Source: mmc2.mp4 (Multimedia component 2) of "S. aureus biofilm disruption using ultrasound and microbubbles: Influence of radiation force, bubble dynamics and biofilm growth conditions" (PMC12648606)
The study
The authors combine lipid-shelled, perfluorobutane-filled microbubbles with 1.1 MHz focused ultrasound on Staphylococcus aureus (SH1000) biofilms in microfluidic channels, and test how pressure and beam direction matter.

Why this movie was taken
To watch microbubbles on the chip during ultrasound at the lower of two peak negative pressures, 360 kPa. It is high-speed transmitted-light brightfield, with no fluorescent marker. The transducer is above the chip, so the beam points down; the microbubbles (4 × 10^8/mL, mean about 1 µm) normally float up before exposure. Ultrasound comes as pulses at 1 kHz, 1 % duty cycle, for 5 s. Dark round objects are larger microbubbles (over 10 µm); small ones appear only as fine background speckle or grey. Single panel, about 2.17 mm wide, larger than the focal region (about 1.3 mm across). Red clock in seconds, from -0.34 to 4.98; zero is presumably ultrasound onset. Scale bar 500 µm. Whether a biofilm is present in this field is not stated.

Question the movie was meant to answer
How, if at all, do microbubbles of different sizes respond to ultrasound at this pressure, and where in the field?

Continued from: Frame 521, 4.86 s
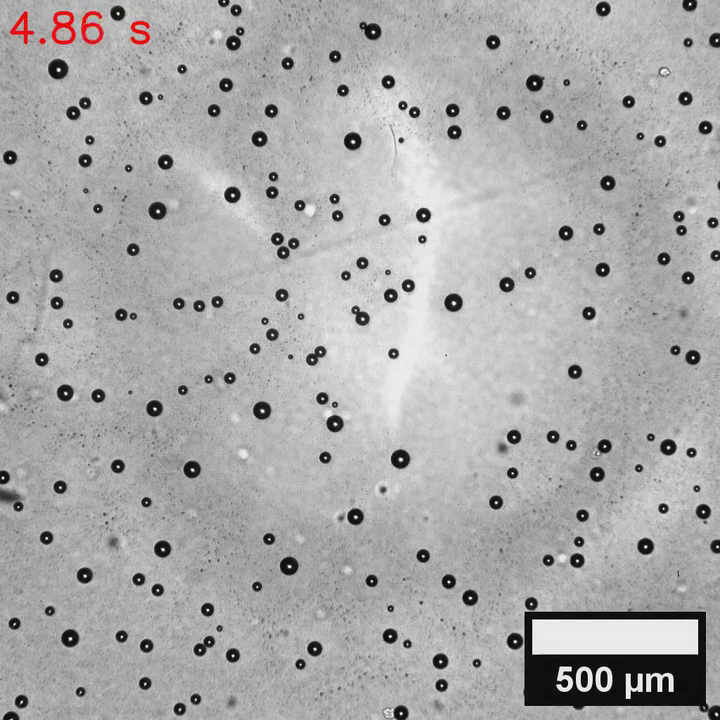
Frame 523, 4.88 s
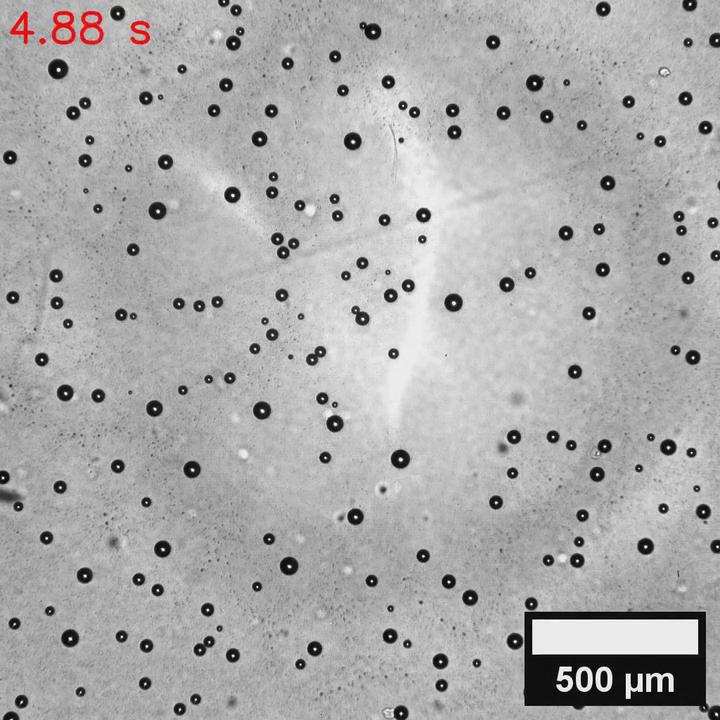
The microbubble suspension as a whole does not visibly change over these 0.02 s. About 20 pulses (0.2 ms of sound) fit here, and at the lanes' recent drift the clear band and the streak among the crowded large bubbles should move less than 1 µm, so their stillness fits continued slow sorting without showing that it has stopped. The resolved large bubbles neither move, change size nor merge.

One small body does respond abruptly. In the greyer, speckled margin on the side away from the crowded large bubbles, two dark specks that had been closing on each other have just come into contact as one elongated speck. It is distinct at 4.86 and 4.87 s and loses most of its contrast by 4.88 s, within about ten pulses, while neighbouring specks persist. A merged bubble a few micrometres across would approach resonance at 1.1 MHz, so it may have been pushed out of focus or broken up. This is one event near the resolution limit and not evidence of widespread rupture.

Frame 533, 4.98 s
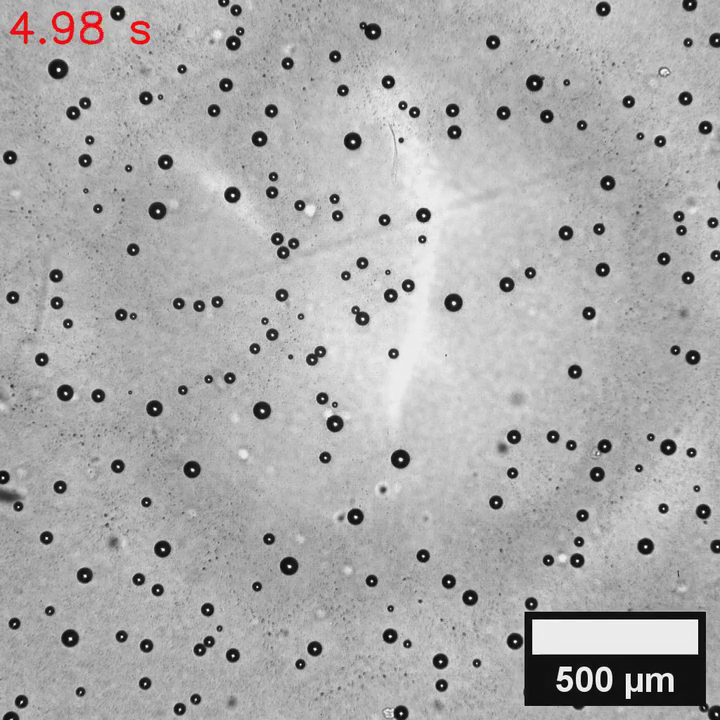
The small microbubbles show no clear further rearrangement of their lanes over the last 0.1 s. About 100 pulses (1 ms of sound) fit here, and at the lanes' recent drift they should move only 2 to 4 µm, about the smallest shift that can be measured. The clear band, the streak and the greyer rim hold their place and contrast, and the resolved large bubbles neither move, shrink nor merge.

After nearly 50 ms of cumulative sound, the response at 360 kPa remains selective. The fine population cleared fastest within the first pulses and then sorted slowly, within the focal region and in a rim just outside it, and some small bubbles gathered into darker specks. Bubbles well over 10 µm barely responded. The migrating, sharpening lanes and the rim favour displacement of intact small bubbles by radiation force and streaming, but rupture of some remains possible. The recording ends just before the sound should stop, so it cannot show whether the pattern relaxes, nor what happens to any biofilm.

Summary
Lipid-shelled microbubbles compress and swell in each pressure cycle, so ultrasound can push them, draw them together or break them, and size governs how strongly. Before onset (−0.34 to −0.02 s) the large bubbles were motionless, probably resting under the channel roof, and the small ones formed an even speckle. Within about ten pulses of onset (0.00 s) the speckle thinned over a patch roughly 0.6 by 1 mm, with fainter separate clearings around it. The patch then changed more slowly. A bright core and a faint greyer arc outside the patch appeared by 0.68 s, and by 2.04 s these had become a clear band and a broad grey rim. One outlying clearing, among the crowded large bubbles, sharpened into a streak by 3.34 s. Band and streak shifted slowly until about 4.86 s. From about 1.4 s dark specks also grew in number, and later some joined. Small bubbles were probably pushed down by radiation force, then sorted sideways by streaming or an uneven field. Large bubbles kept their place and size, with no visible merging or collapse.

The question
The movie answers partly. At 360 kPa the response depends on size and place. The fine population clears mainly within an area matching the focal region, from 0.00 s, while the rim, centred about 0.75 to 0.8 mm from the patch centre, lies just outside it. Large bubbles stay put from −0.34 to 4.98 s. The clearest exception among resolved bodies is about 10 µm across: it started moving at onset, drifted some 40 µm by 0.68 s and later blurred. "Where" is fairly clear; "how" is not. Single 1 µm bubbles, depth and megahertz pulsation are unresolved, so displacement, favoured by the rim and migrating lanes, cannot be fully separated from rupture. Effects on biofilm cannot be judged.

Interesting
1. Discrete dark specks outside the rim rise from about 3 to 50 per mm² between onset and 4.98 s, and after about 3.5 s neighbours visibly approach and join; one joined pair fades abruptly at 4.88 s. Small bubbles probably cluster or coalesce. Clustering and coalescence are known for lipid-shelled bubbles at 1.125 MHz in a microchannel (PMC13264341). Sure of the gathering, unsure whether shells fuse. Test with higher magnification and fluorescent shells.

2. The clear lanes are narrow, angled to each other and still migrating at 4.86 s, so microbubble delivery to a biofilm may be uneven within one focus. In a standing wave, bubbles driven below resonance move toward pressure maxima (PMC6187510), so lateral radiation force alone would not simply empty a focus of 1 µm bubbles; streaming or side lobes may matter. Sure of the lanes, unsure of the cause. Test by tracking tracer beads with and without microbubbles, mapping pressure, and staining the biofilm to compare damage with the lanes.

3. At the patch core more than half of the early clearing came with the first ten or so pulses, so short exposures might already move bubbles toward the channel floor. In a closer, faster recording from the same study (pressure not stated), most of the speckle is lost within a few milliseconds. Sure of the timing, less of the direction. Test by refocusing on the floor after 10, 100 and 1,000 pulses.

